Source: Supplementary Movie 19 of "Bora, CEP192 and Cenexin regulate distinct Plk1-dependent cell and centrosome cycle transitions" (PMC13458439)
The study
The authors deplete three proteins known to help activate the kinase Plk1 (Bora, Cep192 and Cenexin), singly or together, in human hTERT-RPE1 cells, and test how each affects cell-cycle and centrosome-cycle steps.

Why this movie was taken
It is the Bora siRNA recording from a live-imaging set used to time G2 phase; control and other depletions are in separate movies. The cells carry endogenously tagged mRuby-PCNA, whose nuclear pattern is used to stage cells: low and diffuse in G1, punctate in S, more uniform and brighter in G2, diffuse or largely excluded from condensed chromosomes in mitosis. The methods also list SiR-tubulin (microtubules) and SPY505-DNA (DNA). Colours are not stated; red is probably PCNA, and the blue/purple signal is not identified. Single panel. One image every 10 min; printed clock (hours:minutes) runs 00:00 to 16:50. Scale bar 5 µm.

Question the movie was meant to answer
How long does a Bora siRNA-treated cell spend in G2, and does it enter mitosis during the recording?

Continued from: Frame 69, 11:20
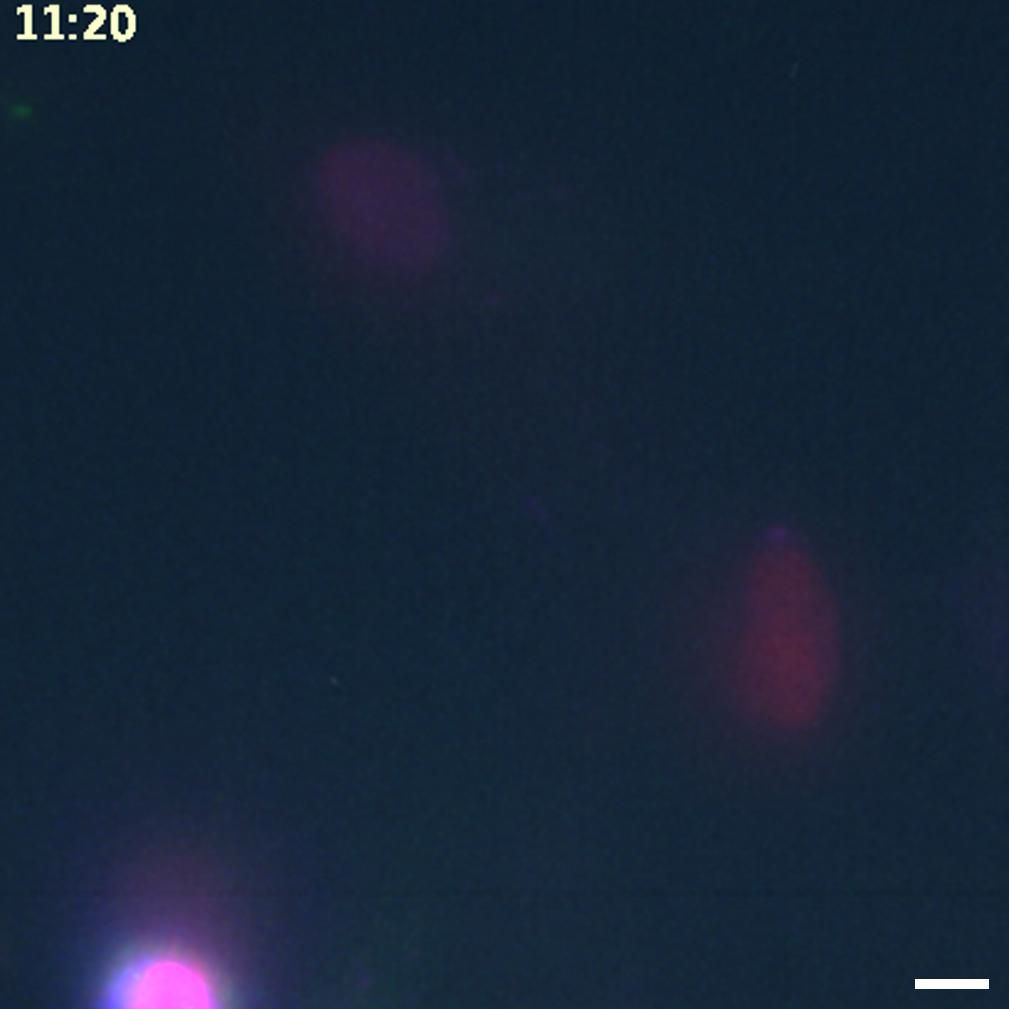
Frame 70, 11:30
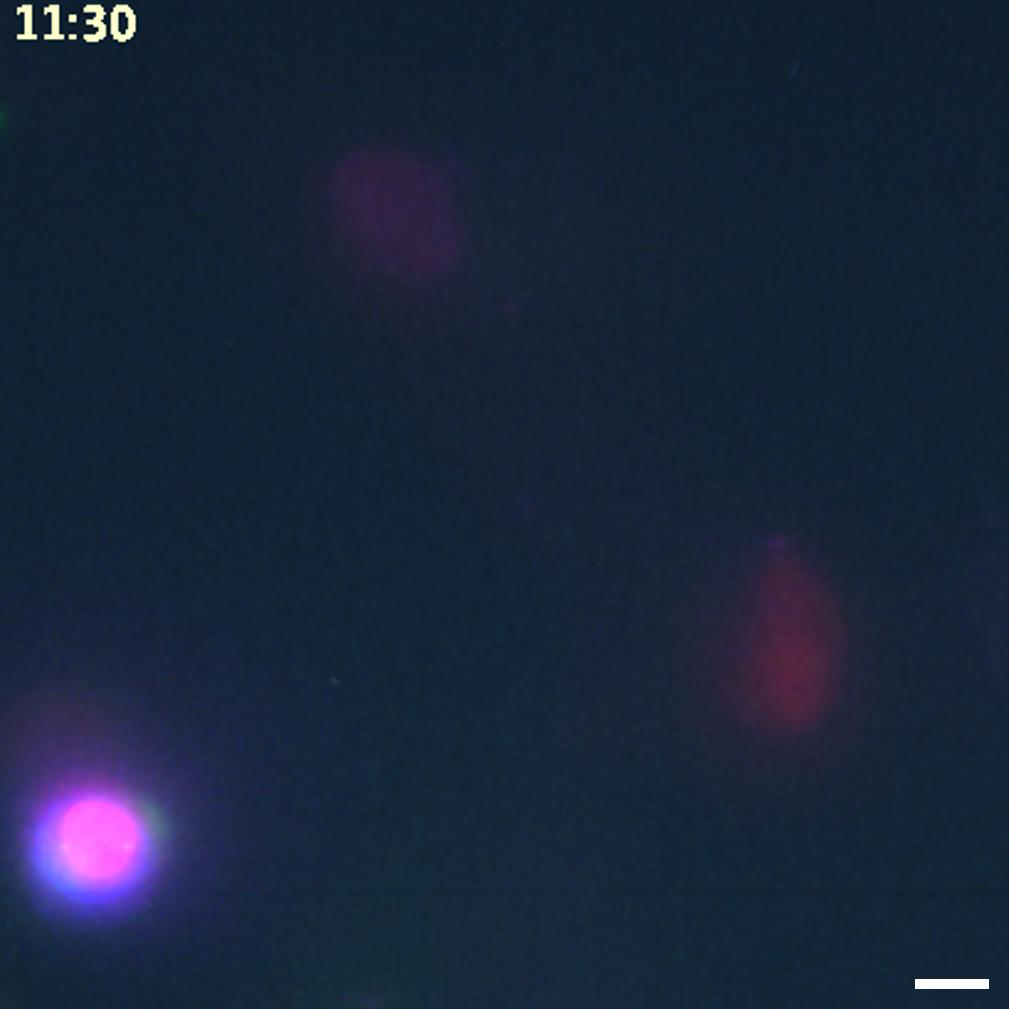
The round body is most probably a dead, shrunken cell drifting over the dish, and the whole of it is now in view. It is only about 9 to 10 µm across, with a compact core of roughly 7 µm, smaller than the G2 nucleus. Its saturated core lies inside a shell of the probable DNA dye, which dead cells often take up in excess. A rounded mitotic RPE1 cell should be larger, with PCNA spread around dark chromosomes, so this supports the earlier reading, with a pyknotic nucleus as the likely core. It moves at least 10 µm in ten minutes without changing form, as a loosely attached body might. Whether Bora loss contributed to its death cannot be judged.

The followed cell remains in G2, almost 11 hours after replication ended. Its PCNA is still enclosed, slightly stronger in the broad end than at the tapered tip, probably because the nucleus is thicker or tilted there. The perinuclear spot stays at that tip. The other nucleus drifts slightly and still shows no foci, so it has not visibly entered S phase.

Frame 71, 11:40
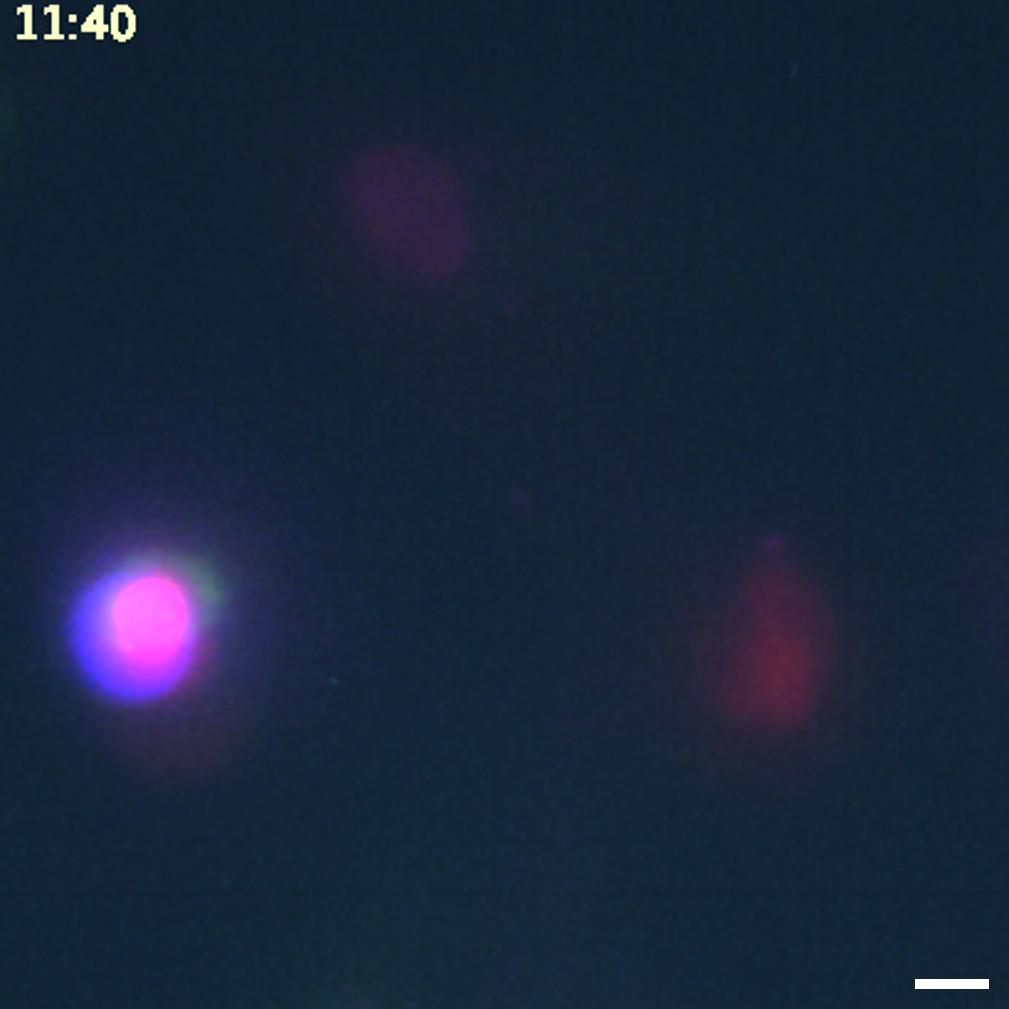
The followed cell is still in G2, now 11 hours after replication ended, with no sign that it is committing to mitosis. Its PCNA stays enclosed and free of foci. The nucleus tapers again toward the perinuclear spot, repeating the reversible teardrop shape seen at 10:00, so cytoskeletal tension on an intact nucleus remains the likely cause rather than early mitotic change.

The dead-looking body travels about 15 µm, faster than RPE1 cells usually crawl, without spreading or dividing, which fits loose, passive drift. Its compact core now sits to one side of the surrounding signal, and a faint blurred patch beside it has changed sides, perhaps a fragment turning with it. If the channels were exposed in sequence, movement between exposures could produce part of that offset, so the earlier core-and-shell anatomy is less certain than I suggested.

The other nucleus shifts only slightly and shows no replication foci, still compatible with G1.

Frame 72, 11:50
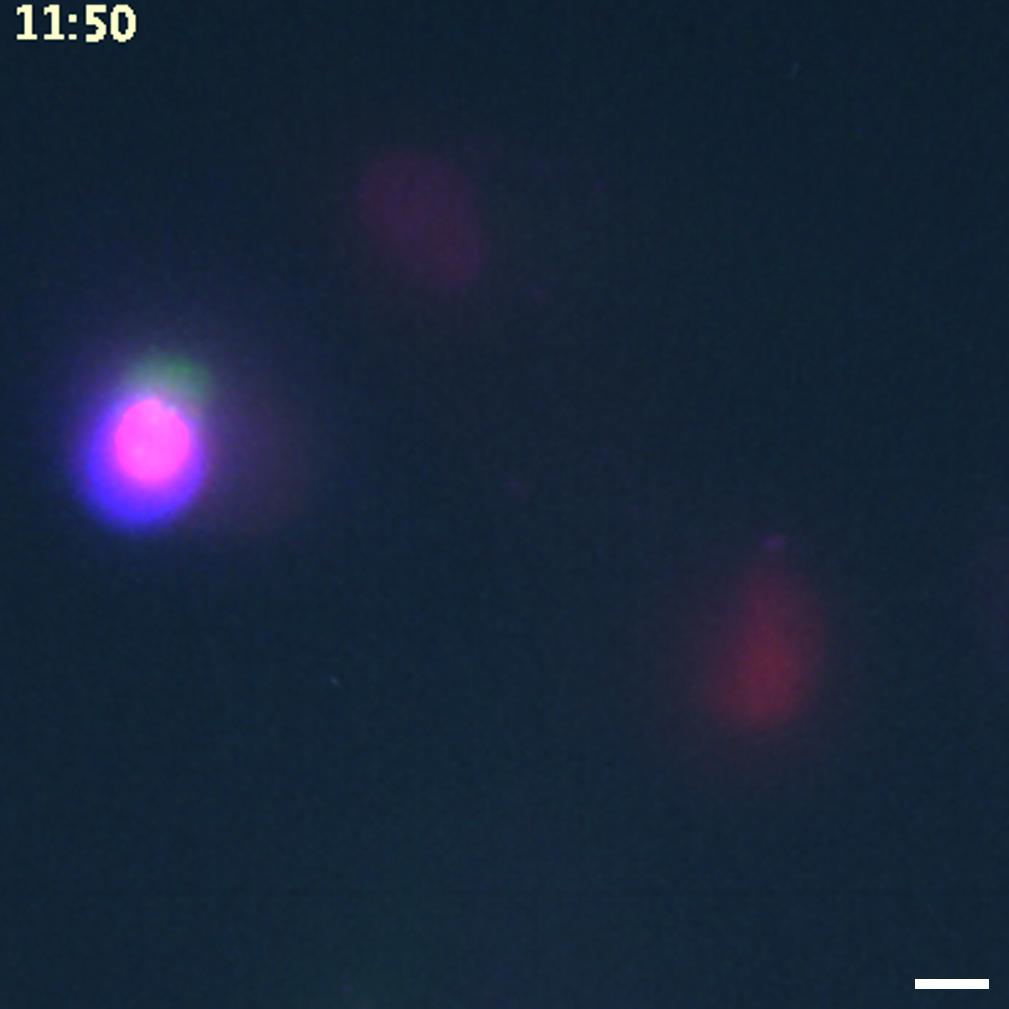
The followed cell remains in G2, about 11 hours 10 minutes after replication ended, and Cdk1 still shows no sign of triggering mitosis. Its faint PCNA stays within a teardrop nucleus, without foci, and the perinuclear spot holds its place just beyond the tapered tip. The blunt end swings slightly while the tip stays put, as if the nucleus were pivoting about an anchored point, perhaps near the centrosome, though a change this small could be a tilt.

The dead-looking body drifts about another 12 µm without spreading or dividing, and its compact core keeps its size, which again fits passive movement of a pyknotic cell. Its parts have changed position around the core, favouring a tumbling body. At its net speed, a delay of seconds between exposures would give too little offset, although jerky drift could still contribute.

The other nucleus shifts about 1 µm and shows no replication foci, still compatible with G1.

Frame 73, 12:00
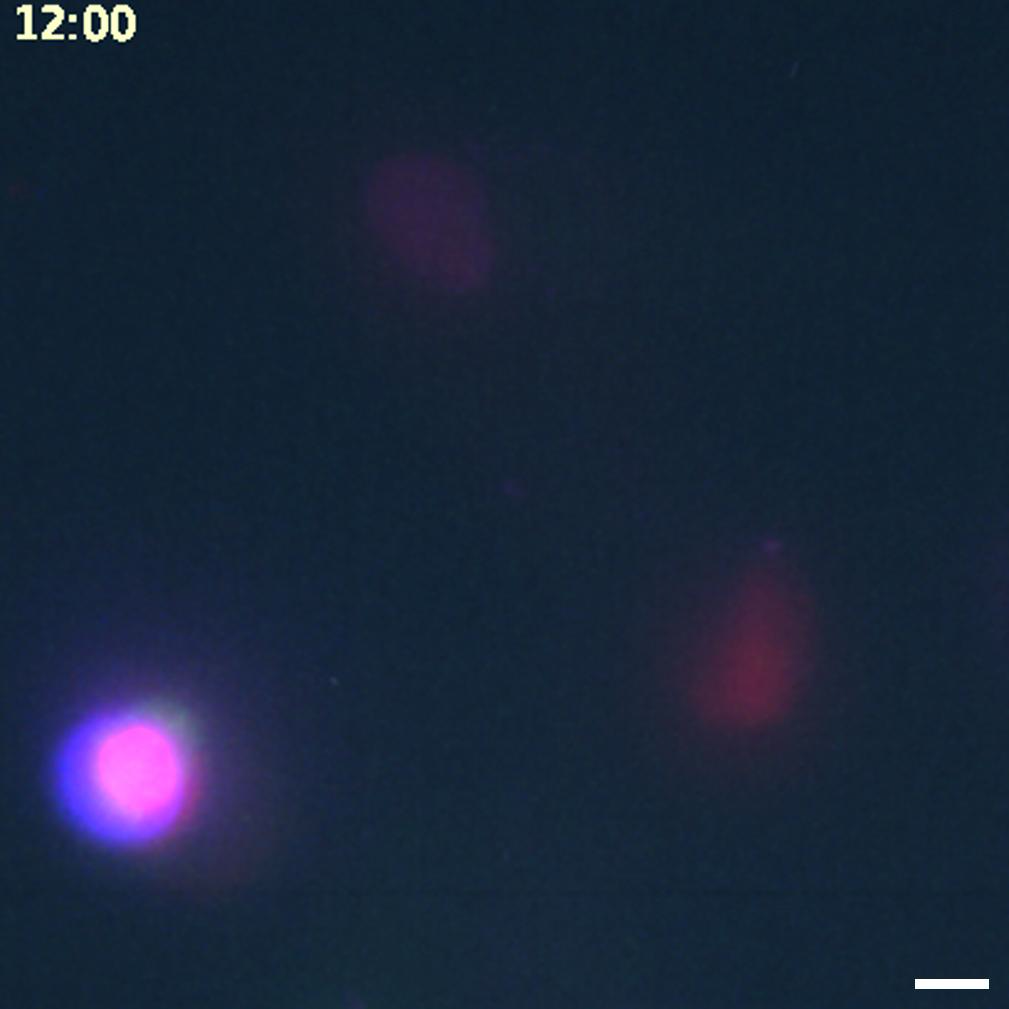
The followed cell remains in G2, about 11 hours 20 minutes after replication ended, and has not visibly committed to mitosis. Its weak PCNA is still enclosed in a teardrop nucleus without foci, so there is neither envelope opening nor renewed replication. The blunt end swings another 1 µm or so while the perinuclear spot barely moves. This modestly supports a nucleus pivoting near an anchored tip, although tilt could look the same.

The dead-looking body covers about 22 µm in ten minutes, its longest step yet, while staying round and compact. RPE1 cells rarely crawl so fast, so passive drift, perhaps by medium flow, is the best explanation. The shell of probable DNA dye has moved around to another side of the core, again suggesting tumbling. The core looks slightly larger, but saturation or focus could account for that, so it is no evidence of swelling.

The other nucleus shifts less than 1 µm and shows no replication foci, still compatible with G1.

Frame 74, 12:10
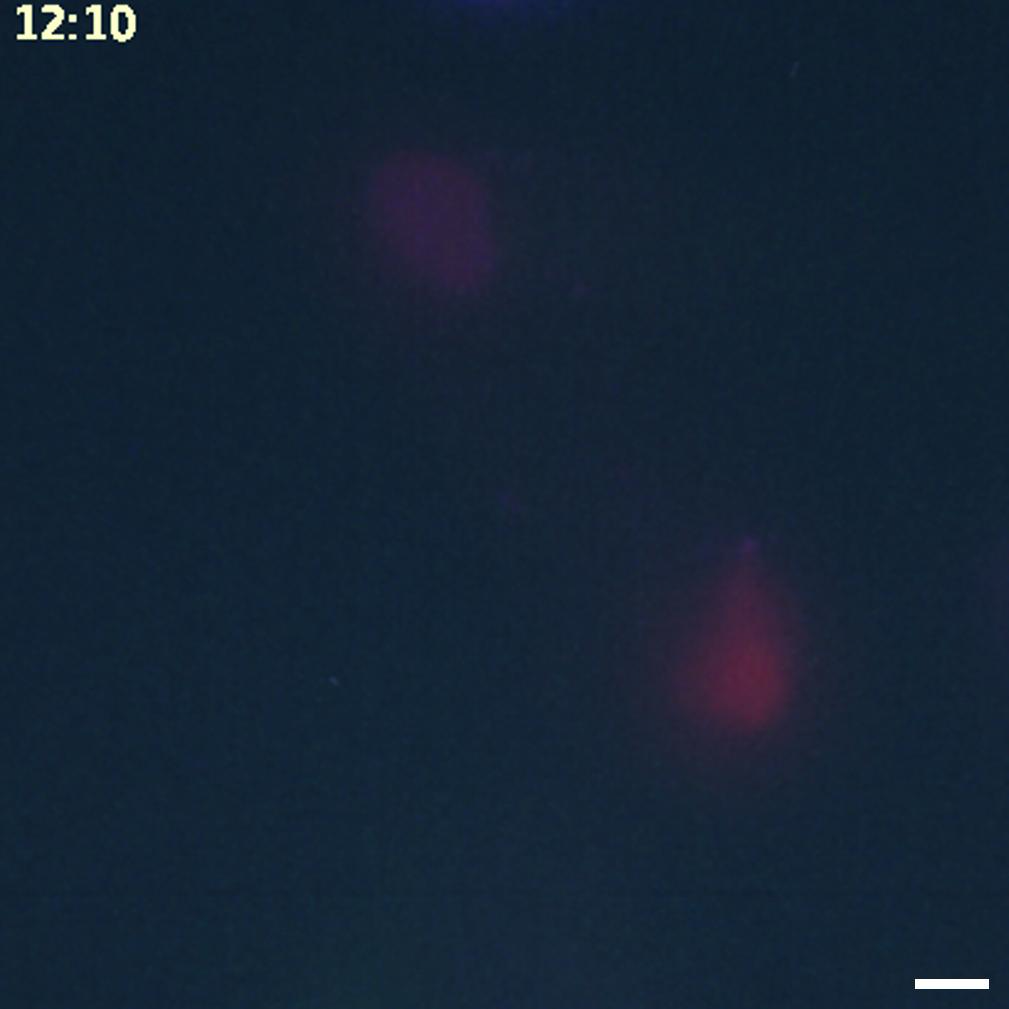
The followed cell remains in G2, about 11 hours 30 minutes after replication ended, and its PCNA is still enclosed in a focus-free teardrop nucleus, so Cdk1 has not visibly triggered mitosis. This time the tapered tip and the perinuclear spot shift together by about 1.5 µm while the blunt end moves less. That weakens my suggestion of a nucleus pivoting about an anchored tip; more likely the spot is coupled to the nucleus and both follow shifting cytoskeletal forces.

The dead-looking body disappears from the field within one interval. It lay close to the field's edge and had just moved 22 µm, so drifting out of view is far likelier than lysis, and no debris remains where it was. A glow of the probable DNA dye now appears at another edge, beyond the second nucleus. This could be the same body, which would need a jump of nearly 60 µm, or a different cell.

The second nucleus hardly moves and shows no replication foci, still compatible with G1.

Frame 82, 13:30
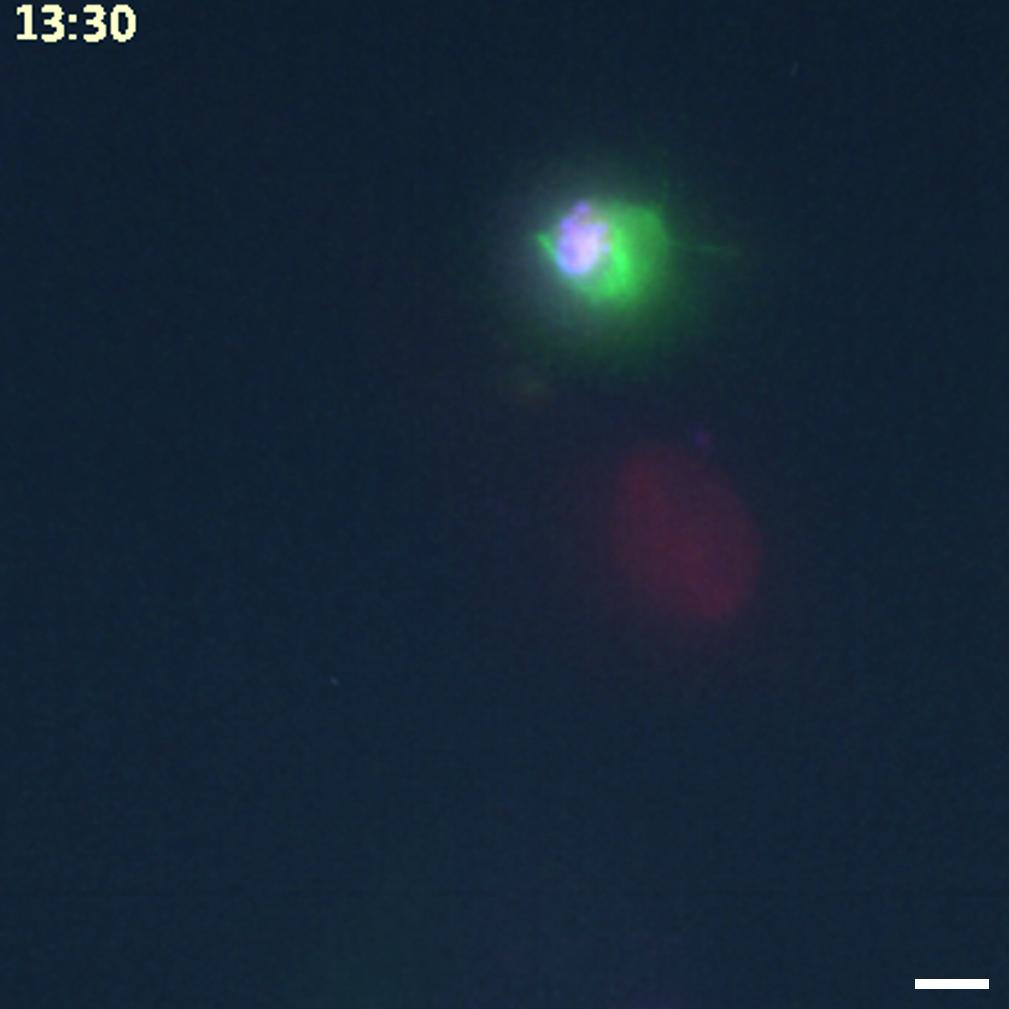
The second cell, which I had read as G1, is now probably dying by apoptosis. Its oval nucleus drifts slowly until 12:50, then by 13:00 it has shrunk, become notched and jumped about 11 µm. By 13:20 it is a lumpy, bright core roughly 5 µm across, pushed to one side of a small, round cell with thin projections, probably retraction fibres. The bright fibrous signal around it is probably SiR-tubulin in collapsed microtubules, although dying cells can also take up more dye. Mitotic rounding is the main alternative, but such a small core with PCNA apparently retained, and no spindle around it, fits pyknosis better. Its resemblance to the earlier drifting body supports calling that one dead too. Bora loss, light and dye toxicity are all possible causes.

The followed cell remains in G2, nearly 13 hours after replication ended. Its nucleus broadens again from teardrop to oval and migrates with its perinuclear spot. Its PCNA looks dimmer but stays enclosed, consistent with the nucleus flattening rather than its envelope opening.

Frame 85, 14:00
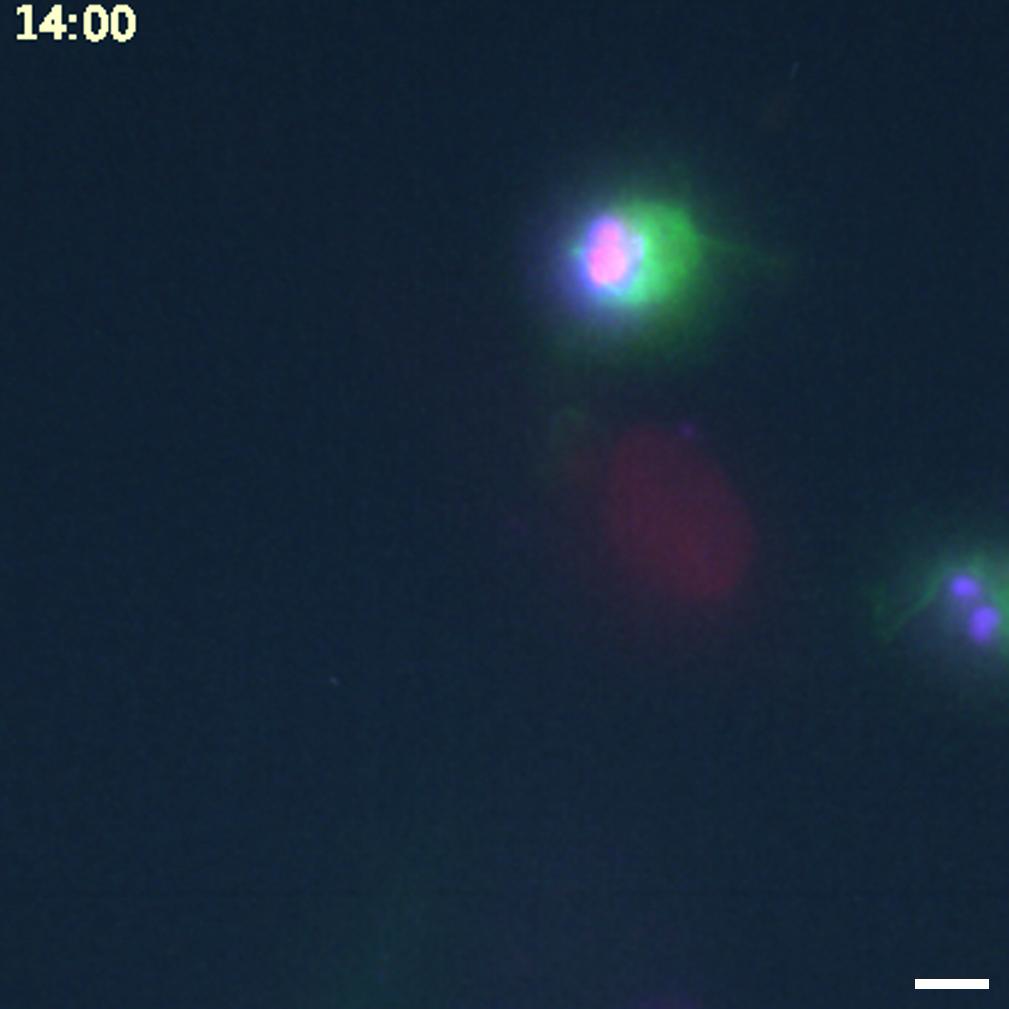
The second cell keeps dying rather than dividing. Its clumped DNA fuses into one dense mass, and the signal in the probable PCNA channel intensifies until, by 14:00, the core starts to pinch into two unequal lobes. That fits a condensed nucleus shrinking and beginning to fragment, though autofluorescence or dye uptake could add to the brightness. Thirty more minutes bring no spindle, chromosome plate or symmetric separation, which weakens the mitotic alternative.

Another small cell, probably a floating apoptotic one, appears beside the followed cell at 13:40. It sharpens as it drifts away, as if settling onto the dish. Its irregular clumps become two smooth bodies about 2 µm across. They are too small for daughter chromosome sets and keep strong signal in both the probable PCNA and DNA-dye channels, about twice the followed nucleus's PCNA-channel signal, whereas mitotic chromosomes would exclude PCNA. Nuclear fragmentation is therefore likelier than anaphase.

The followed cell remains in G2, nearly 13.5 hours after replication ended. Its PCNA stays even and enclosed in an oval nucleus, with the perinuclear spot still at one tip, so it has neither entered mitosis nor joined the dying cells.

